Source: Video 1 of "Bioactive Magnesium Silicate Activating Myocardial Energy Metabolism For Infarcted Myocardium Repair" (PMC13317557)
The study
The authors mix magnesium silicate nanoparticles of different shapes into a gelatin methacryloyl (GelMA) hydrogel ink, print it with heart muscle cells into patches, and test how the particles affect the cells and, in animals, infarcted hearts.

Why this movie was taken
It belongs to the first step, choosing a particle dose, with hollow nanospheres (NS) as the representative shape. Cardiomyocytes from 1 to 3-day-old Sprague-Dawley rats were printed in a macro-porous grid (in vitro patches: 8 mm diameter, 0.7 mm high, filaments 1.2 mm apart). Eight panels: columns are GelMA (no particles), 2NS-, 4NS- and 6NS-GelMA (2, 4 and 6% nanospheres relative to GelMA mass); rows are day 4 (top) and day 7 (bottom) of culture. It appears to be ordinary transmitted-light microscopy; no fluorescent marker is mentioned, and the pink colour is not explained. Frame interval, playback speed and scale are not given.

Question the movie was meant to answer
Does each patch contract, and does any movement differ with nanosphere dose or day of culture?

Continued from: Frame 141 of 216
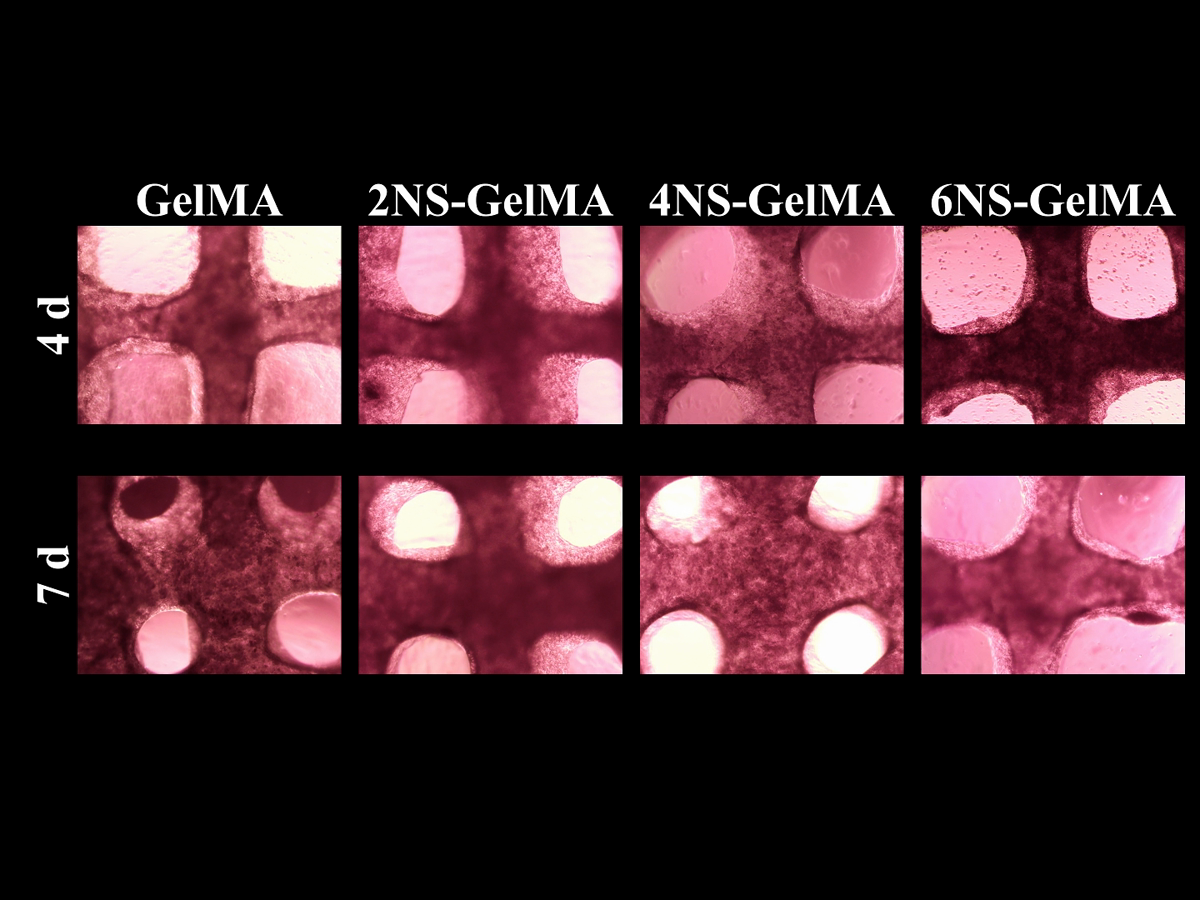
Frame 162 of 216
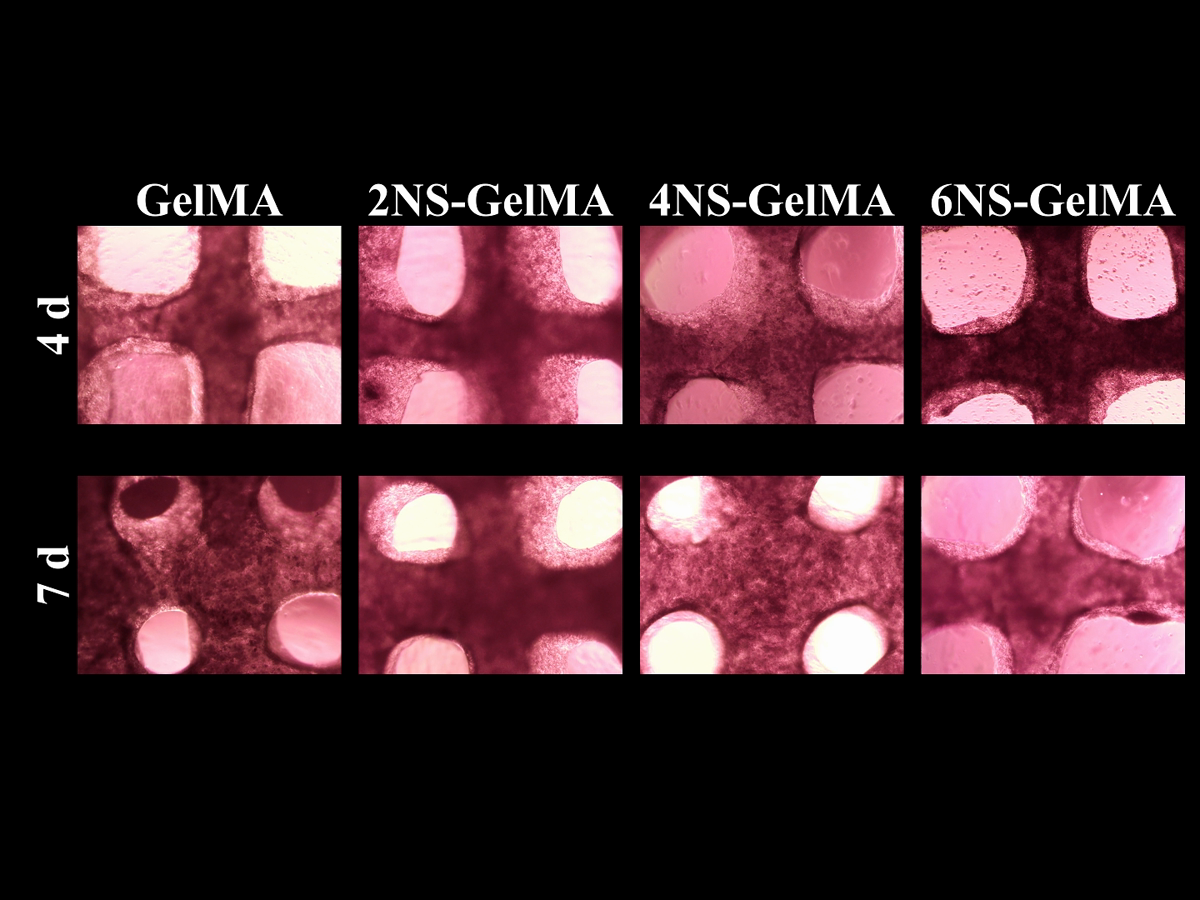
The day 7 patch with 2% nanospheres relaxes from the beat at frame 141, beats once more and is starting again at the end. Its pores are mostly back by 145 and at rest by 148, swing by 151, are still partly displaced at 155 and at rest by 158. By this frame they have moved toward the lower pores, the small shift that has preceded earlier swings.

The onsets at 141 and 151 look closely spaced, yet they fit the same twelve-frame rhythm, because in the second beat the image caught the early part of the swing and in the first a later part. The displacement is about as large each time. There is thus no sign of a premature, weakened beat.

Meanwhile the day 7 patch at 6% makes barely more than one slow cycle, peaking near 151, and the 4% patch makes two or more, near 145, 155 and 162. The rates remain clearly separate, which again points to independent pacemakers in each patch.

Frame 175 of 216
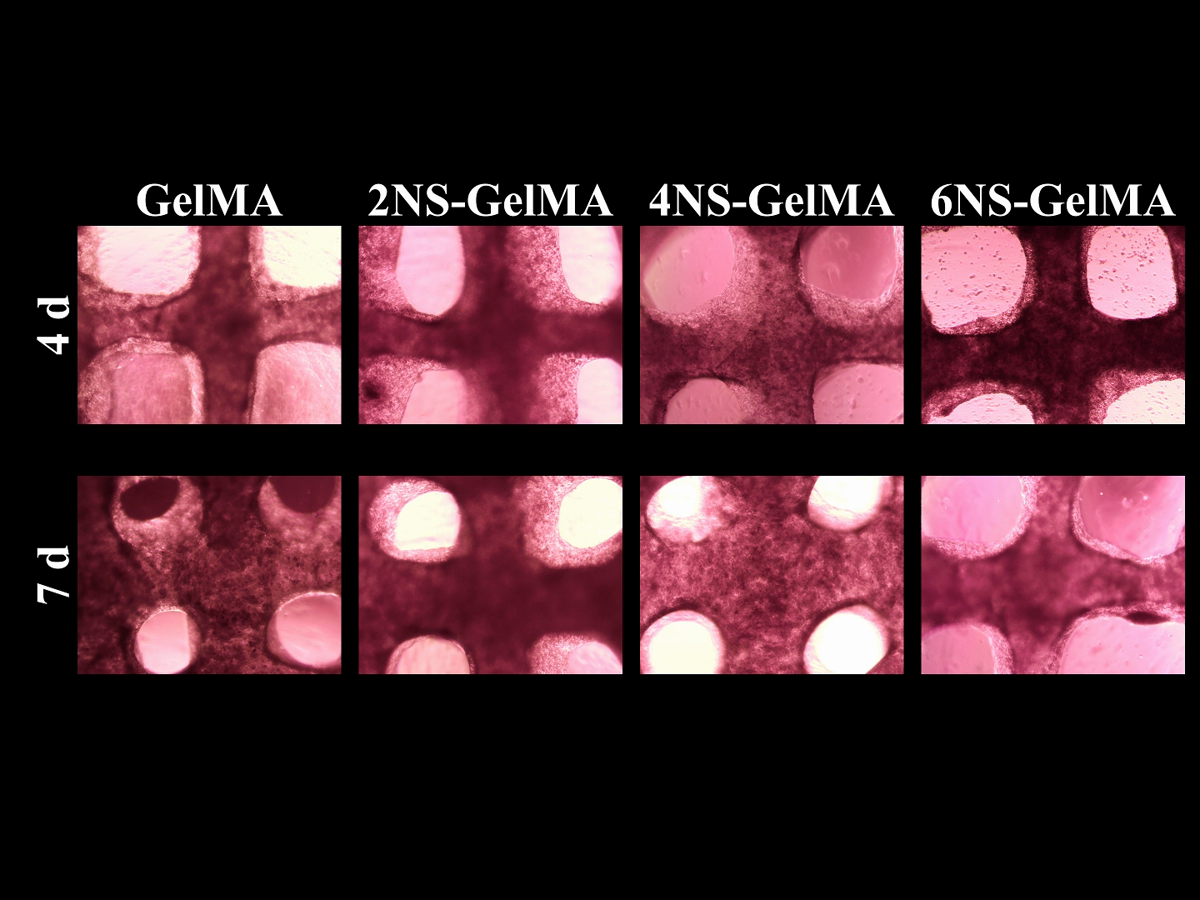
The day 7 patch with 2% nanospheres beats once, relaxes and is contracting again by this frame. Its pores are fully displaced at frame 165, mostly back by 169, at rest by 172 and displaced again at 175. The direction and extent match earlier beats, so the same coupled cardiomyocytes probably pull on the grid each time.

The gaps between detected onsets have run fourteen, ten, fourteen and ten frames. Although this looks like paired beating, a beat that lasts about three and a half images must be caught alternately three and four images apart. The position within each swing follows the same rule, so one regular pacemaker explains the record and there is no need for two competing groups or failed conduction.

The particle-free day 7 patch is equally regular, displaced near frames 165 and 175, at less than half the travel.

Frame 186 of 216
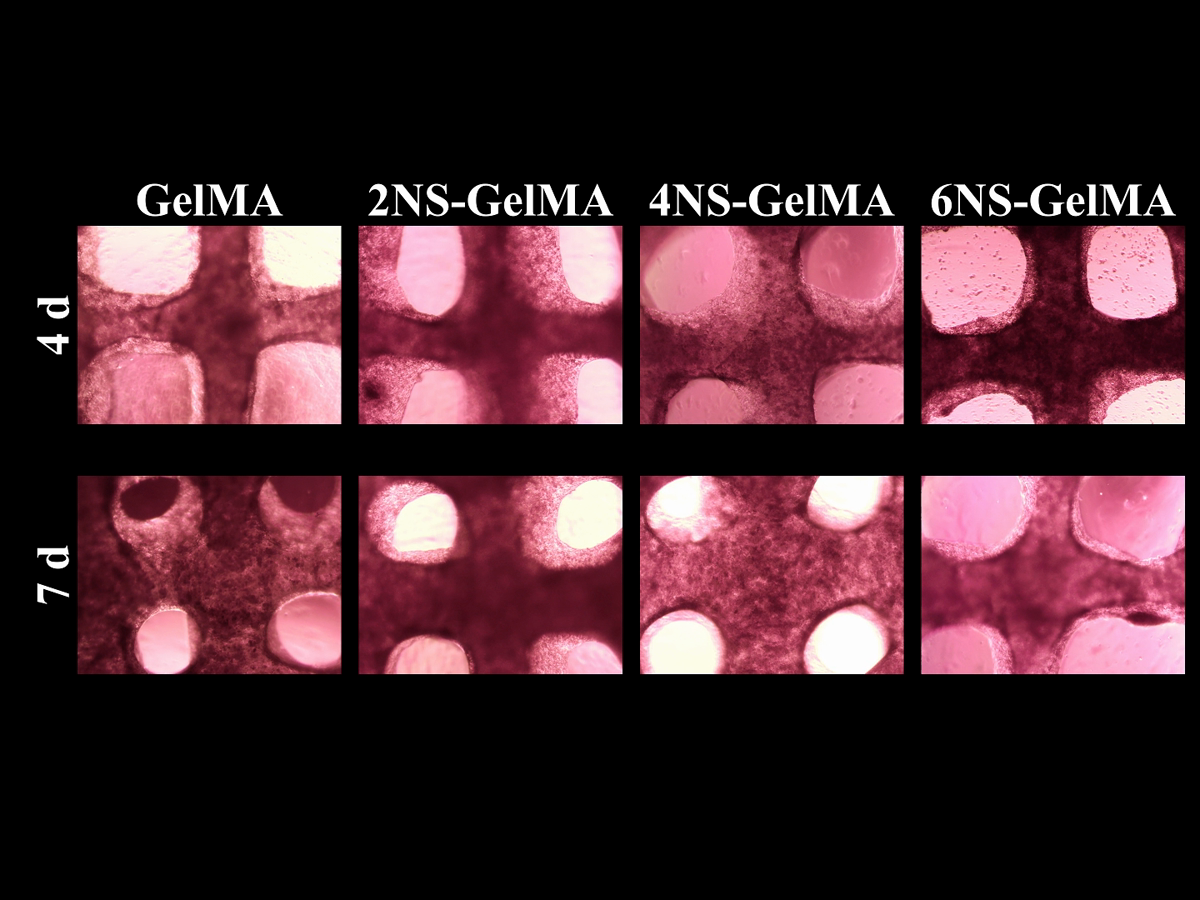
The day 7 patch with 2% nanospheres relaxes from the beat caught at frame 175 and is starting the next one by this frame. Its pores are partly back by about frame 179 and at rest by 182. By 186 they have moved roughly halfway sideways and toward the lower pores, as in the first step of earlier beats. Relaxation thus again takes several frames, consistent with calcium being pumped back into stores and out of the cells while the stretched gel recoils.

This onset, about eleven frames after the last, falls where a steady rhythm predicts.

The day 4 patch at 4% is displaced at about frame 182, one slower cycle after 169, with its strongest movement still at the outer margin of the upper left pore. A lasting local hot spot suggests that one well-connected cluster does most of the work there, unlike the broad pull at day 7 with 2%.

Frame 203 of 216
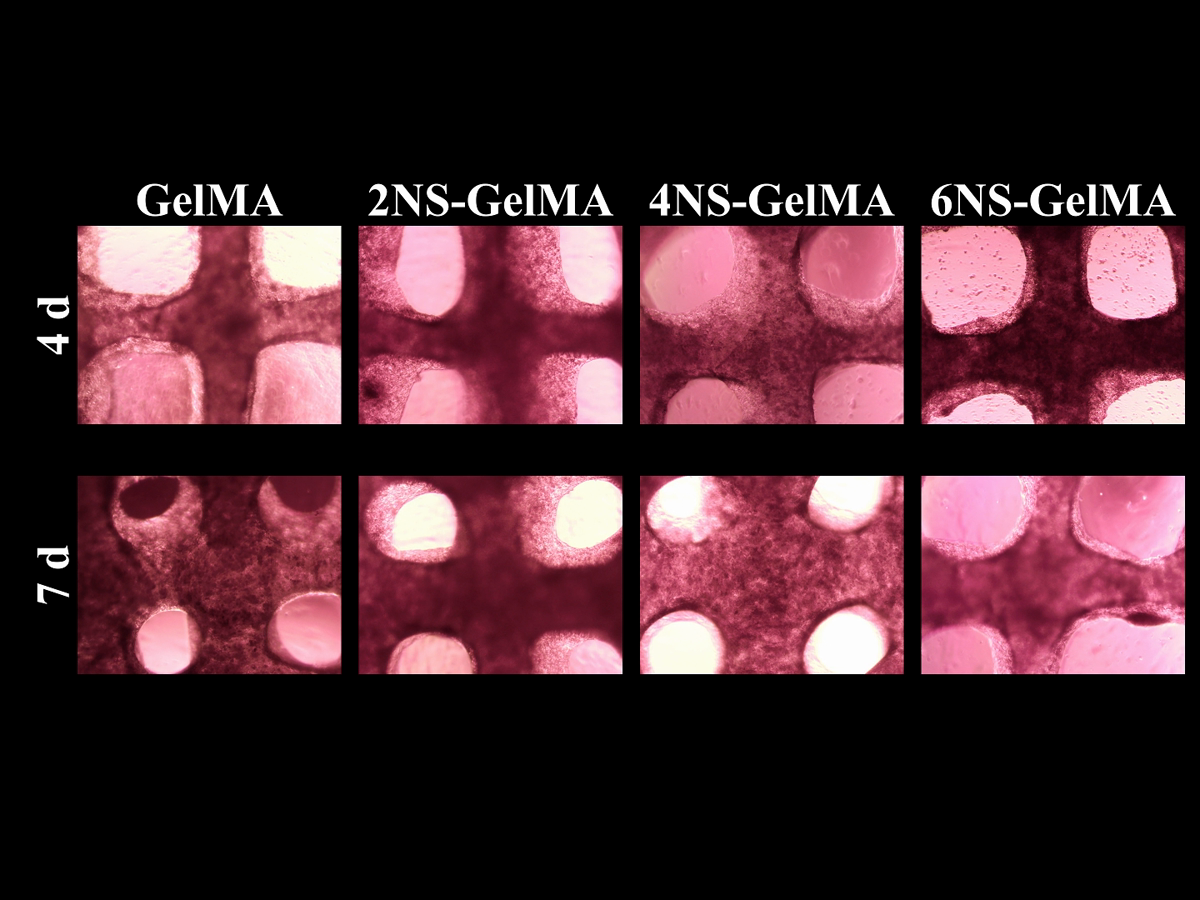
The day 7 patch with 2% nanospheres finishes the beat begun at frame 186 and beats once more. Its pores are fully displaced at 189, mostly back by 193 and still near rest at 196. They swing again by 199 and are partly returned by this frame. In the second beat the upper pores swing sideways somewhat more than the lower ones and shift away from the middle of the grid, while the lower pores shift slightly the other way. The filament crossing between the rows is therefore stretched during the beat, as expected if cardiomyocytes pull from beyond it, above and below or at the sides. Vibration of the recording could not move the rows apart.

The two onsets, again about ten to fourteen frames apart, keep the same rhythm.

The day 7 patches at 4% and 6% both reach a displacement near 199, a coincidence of two different rhythms, since their neighbouring beats do not line up.

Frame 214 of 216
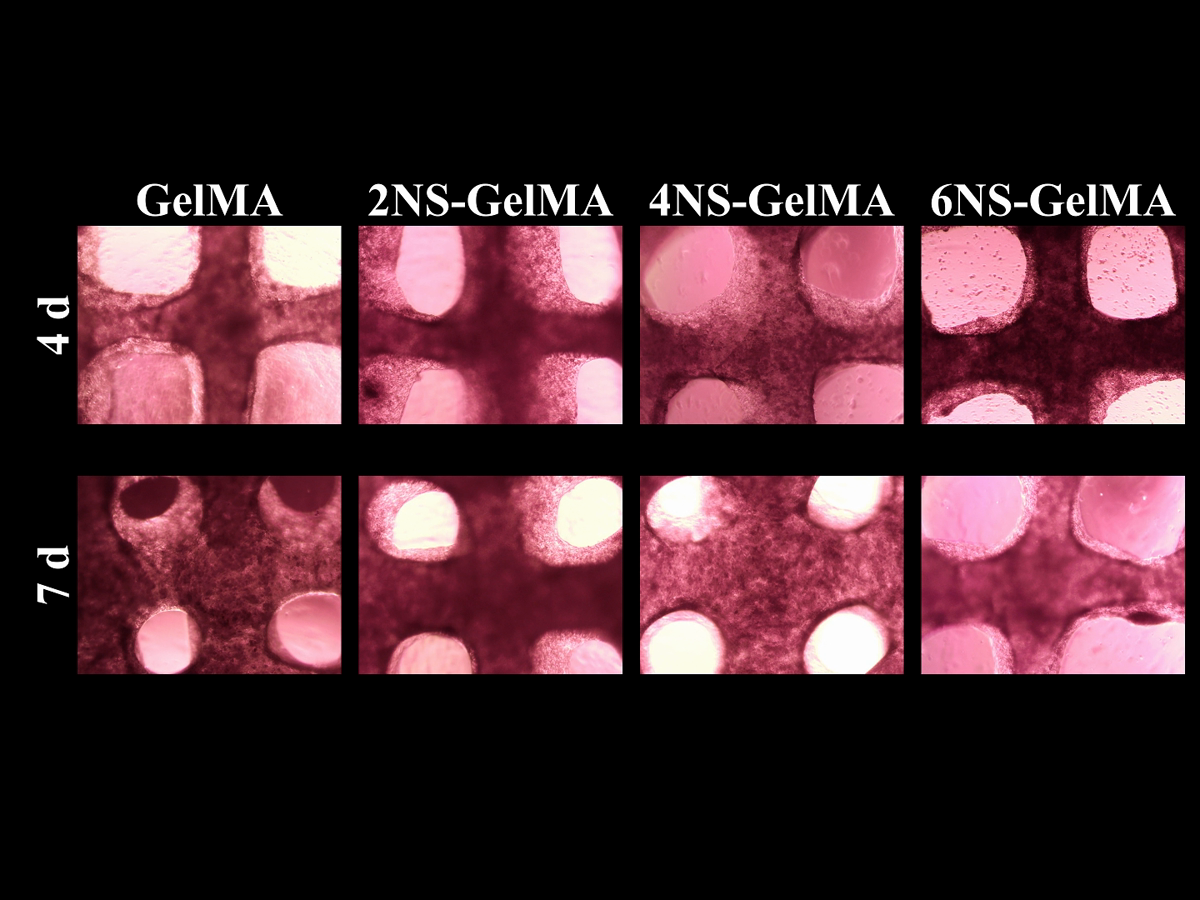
The day 7 patch with 2% nanospheres relaxes, then starts and completes another swing. Its pores are at rest by frame 206, already well shifted sideways and toward the lower pores at 210, and by this frame displaced further and away from the lower pores. About eighteen beats have now passed, evenly spaced at roughly twelve frames and similar in extent, so one stable pacemaker probably drives a broadly coupled tissue.

Seven of the eight patches beat visibly. At day 7 the 2% grid travels about two and a half times as far as the particle-free, 4 and 6% grids, which are alike. At day 4 the 2% grid again leads, with more than twice the travel of the particle-free and 4% grids, while 6% is almost still. Each dose moves further at day 7. That favours 2% and longer culture, but travel in one field also depends on gel stiffness and on where the field sits in the grid, so it is not a direct measure of force.

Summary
Each patch is a soft gelatin grid carrying neonatal heart cells. Known physiology supplies the mechanism: spontaneous depolarisation spreads through gap junctions, calcium rises, actomyosin shortens and pulls on the gel, then calcium clearance lets it recoil.

Seven of the eight patches beat visibly, each at its own steady rhythm, so shared vibration cannot explain the motion. The day 7 patch with 2% nanospheres moves most, about eighteen times at even intervals of roughly twelve frames. Its upper pores swing sideways and then away from the lower pores, take longer to return than to swing out, and recover without lasting deformation. The lower pores swing too, by about two thirds to nearly as much, but do not follow the upper ones away from the middle of the grid, so the gel is strained. The other three day 7 patches move less than half as far. At day 4, 2% moves more than twice as far as particle-free or 4%, and 6% is almost still.

Fresh images come only every three or four frames, so beats appear alternately ten and fourteen frames apart. Calcium, voltage and individual cells were not seen, and without a time scale no beating rate can be given.

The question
The movie answers this in part. Contraction is clear at day 7 in all four patches and at day 4 without particles, at 2% and at 4%; at day 4 with 6% any motion is at the limit of detection. Typical travel, relative to 2% at day 7, is about 0.4 for the other three day 7 patches. At day 4 it is about 0.4 at 2%, 0.2 without particles and at 4%, and 0.04 at 6%. At 2% on day 7, compare rest at frames 90, 138 and 182 with displacement at 93, 141 and 189.

Motion therefore grows from day 4 to day 7 at every dose and peaks at 2% on both days, without rising further with dose. One field per condition, without replicates, cannot establish an optimum. Travel also depends on stiffness and on position in the grid, so it is not force.

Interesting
The patches beat at different apparent rates: at day 7, fastest at 4% (about nine frames per beat), then particle-free (ten), 2% (twelve) and 6% (sixteen). Amplitude and rate thus do not rank the doses alike. Pacemaking cell number, ions released by the particles or chance could explain this. Confidence in the order is moderate, because three to five images per beat could disguise a faster rhythm. Time-stamped, faster recording of several patches per dose would test it; flat cultures of these cells beat steadily at about 129 per minute (PMC3440323).

At 2% on day 7 the gel traces a small loop, swinging sideways before moving away from the lower pores, and at 4% on day 4 one pore margin jumps while the rest moves little. Regions may shorten in sequence, and clusters may act alone before joining with neighbours. I am fairly confident of the patterns, not their cause. Strain maps aligned with calcium imaging would separate these, and brief myosin inhibition should stop the motion if cells cause it.

At 6%, near stillness at day 4 gives way to clear beating at day 7. High dose may delay recovery or junction formation, or stiffen the gel at first; a poor field at day 4 is equally possible. Following the same patch daily, with viability and stiffness measured, would test it. Several pores also look smaller and rounder at day 7, less so at 6%, which might mean cells compact the gel, though swelling or printing variation could do the same.

